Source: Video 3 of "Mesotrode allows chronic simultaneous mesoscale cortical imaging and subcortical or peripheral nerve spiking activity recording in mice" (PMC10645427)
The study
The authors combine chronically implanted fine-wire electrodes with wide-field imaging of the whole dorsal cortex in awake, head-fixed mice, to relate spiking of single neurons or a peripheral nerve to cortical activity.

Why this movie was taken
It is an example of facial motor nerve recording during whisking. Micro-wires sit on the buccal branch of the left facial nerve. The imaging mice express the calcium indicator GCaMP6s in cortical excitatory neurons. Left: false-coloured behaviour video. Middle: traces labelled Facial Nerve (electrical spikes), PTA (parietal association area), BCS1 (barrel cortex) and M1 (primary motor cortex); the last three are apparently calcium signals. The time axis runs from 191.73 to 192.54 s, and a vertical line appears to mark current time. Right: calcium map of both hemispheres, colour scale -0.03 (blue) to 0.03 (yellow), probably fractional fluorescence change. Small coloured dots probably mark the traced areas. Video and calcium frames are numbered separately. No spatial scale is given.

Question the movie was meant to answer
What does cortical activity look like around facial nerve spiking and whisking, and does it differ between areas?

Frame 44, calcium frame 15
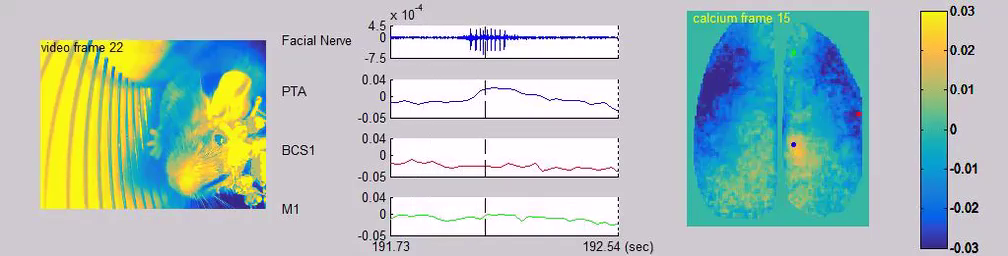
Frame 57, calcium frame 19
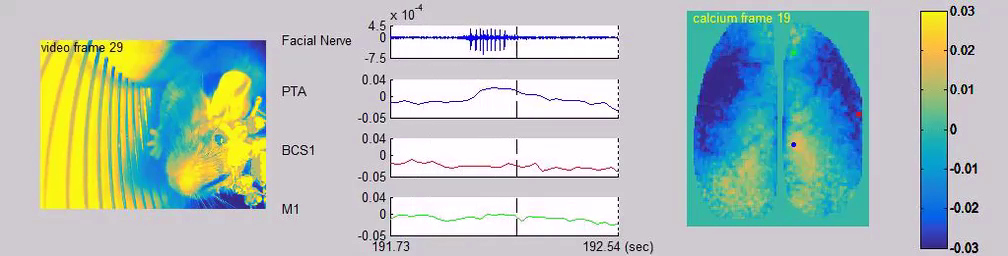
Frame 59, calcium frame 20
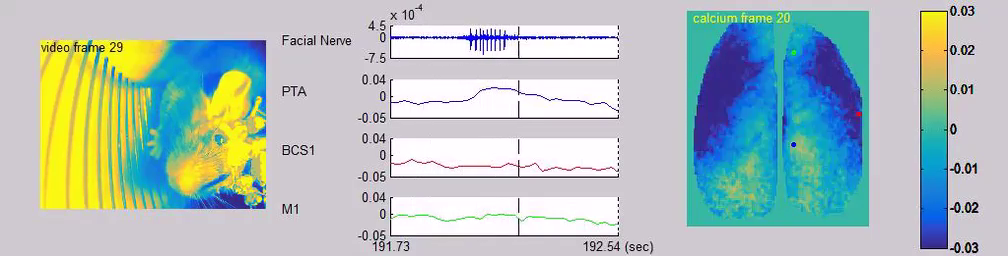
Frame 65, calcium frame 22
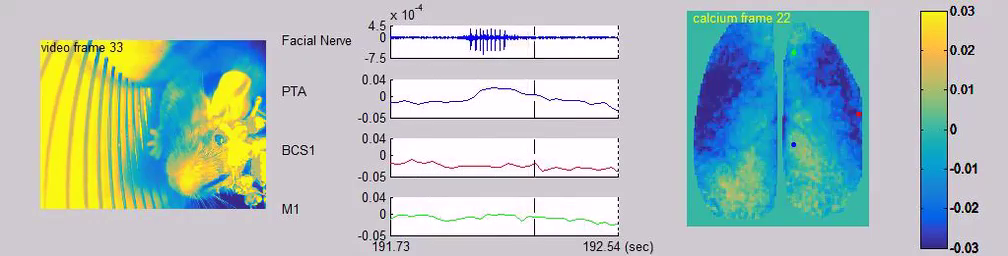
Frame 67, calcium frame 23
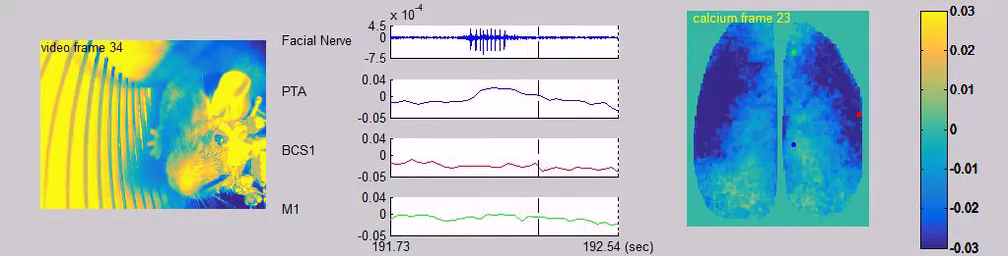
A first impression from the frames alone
A separate, untraced medial focus appears in front of PTA during the burst. Seen: a small bright spot, separated from the PTA focus by a dimmer gap, appears at calcium frame 15. It strengthens at frame 18 and keeps its place through the shared falls and rises to about frame 23. No equally distinct mirror spot is visible. The notes describe only a general forward spread beside the midline. Inference: its fixed position and persistence fit a distinct cortical area better than a travelling edge or noise. It could be medial motor or limb/trunk somatosensory cortex engaged with the facial movement, perhaps as part of a small postural twitch. A dark vessel crossing one continuous active strip could also create the apparent gap.

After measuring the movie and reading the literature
Apparent second active spot is an older gap
A bright spot that seems to switch on by itself in front of the parietal area during one facial-nerve burst is set apart mainly by a narrow dark line that was already there in all 13 calcium frames taken as the pre-burst baseline, although what the line is cannot be told from this movie.

The first reader saw a small bright spot beside the midline, split from the parietal focus by a dim gap, and asked whether a second cortical area joins a facial movement. The spot is real in the pixels: it stands out from about calcium frame 15 to 23 and stays in place. The question is whether the burst makes it separate.

Mostly, it does not. The same gap lies in the same place in 13 of 13 baseline frames. Its depth is 6.9 thousandths before and 8.2 during the burst. The spot rises by 24.9 and the gap by 25.2, so activity does not skip the gap. The test works: when I removed part of the rise from the gap, it reported 8.2 for a loss of up to 8. On the left, the rise is similar and there is no narrow gap. Video 2 shows one continuous strip per side, and I see no separate spot in 0 of 5 averaged mice.

Some measurements go the other way. Against the last frames before the burst the gap deepens by 1.4 to 3.3, at or above what other map positions give. After the burst, spot and rear fall by 16.7 and 20.8, but the gap falls by only 12.6, so the gap fills in. The dark line is therefore not constant, and a small separate contribution remains possible.

What the line is remains untested, because the paper gives no vessel image, reflectance map or second burst of this mouse. Its narrow, slanted, one-sided shape, and the oblique band that brightens late over it, fit a slowly changing vessel signal; blood is known to shade cortical fluorescence. But the vessels I can follow in Fig. 6C slant the other way, and the reflectance averages in Fig. 3 look nearly flat. Six of six optogenetic mice carry a wire-like line with this slant across the right hemisphere, but they are other animals. A slow stripe of low neural activity is also possible.

The source paper reports the broad medial network and names retrosplenial, secondary motor and parietal cortex. For one burst in one mouse, the second focus is best read as that network crossed by an older line. A window photograph and a second whisk from this animal would settle it.

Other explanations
1. A slow neural low-calcium stripe, for example in trunk/limb somatosensory cortex, that recovers late. For: a wide bilateral dark band before the burst; the gap fills in afterwards. Against: narrow, oblique, right side only. About 25%.

2. A wire, glue or skull suture with small movement. For: 6 of 6 optogenetic mice in Fig. 6 supplements 2-7 have a line across the right hemisphere that looks like an implanted wire and slants forward sideways, as this line does; the suture-like pale band in Fig. 7A also slants forward. Against: different mice; Methods passages place the nerve wire on the left buccal branch and describe no cortical wire for this recording; a suture should be on both sides. About 20%.

3. A distinct medial motor or limb/trunk area switches on. For: extra deepening of 1.3-3.3 depending on baseline; the spot and rear fall more than the gap afterwards. Against: gap in 13 of 13 baseline frames, equal rise at the gap, no mirror, Video 2 continuous. About 10%.

4. Noise or compression. Against: odd and even baseline frames give the same fine pattern (r 0.95). About 1%.

5. A constant offset or a purely proportional shadow. Neither fits: the first fails because the gap fills in late, the second because the baseline gap is deep at low signal.

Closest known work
Nearest: PMC10645427 (source, opened). Same preparation and same continuous medial network; it does not mention the spot.

PMC12119086 (opened in part): blood gives uneven fluorescence changes in mice expressing calcium-insensitive GFP, of about 1% at locomotion onset in two-photon imaging, and widefield is affected too. Same: a residue of 0.5-0.8% is plausible. Differs: uncorrected GFP, no test of this line.

PMC10731520 (opened in part): same university, whisking-related widefield GCaMP6s signals and reflectance subtraction. Passages read do not describe this spot.

PMC13326863 (opened in part): brief whisks come with whole-body twitches, so the reader's postural idea is reasonable; it images auditory cortex.

Left as new: only an unexplained line and a possible small extra deepening in one burst.

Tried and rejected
My first version leaned on Fig. 6C and 7A as showing vessels with the line's course; a closer look shows the Fig. 6C vessels slant the other way, so that support is withdrawn. It also treated the line as fixed; the late fill-in shows that it changes. The high-pass correlation of baseline and burst (0.61-0.63) is not decisive, because the rise leaks into it. A simple minimum search missed the burst gap because the front slope won; a two-sided depth replaced it. The single-point bump index was 2.5 against a 95th percentile of 2.8. The painted blue dot notches the PTA profile at y 141-147, so the rear reference is y 136. Four literature searches gave no direct match.

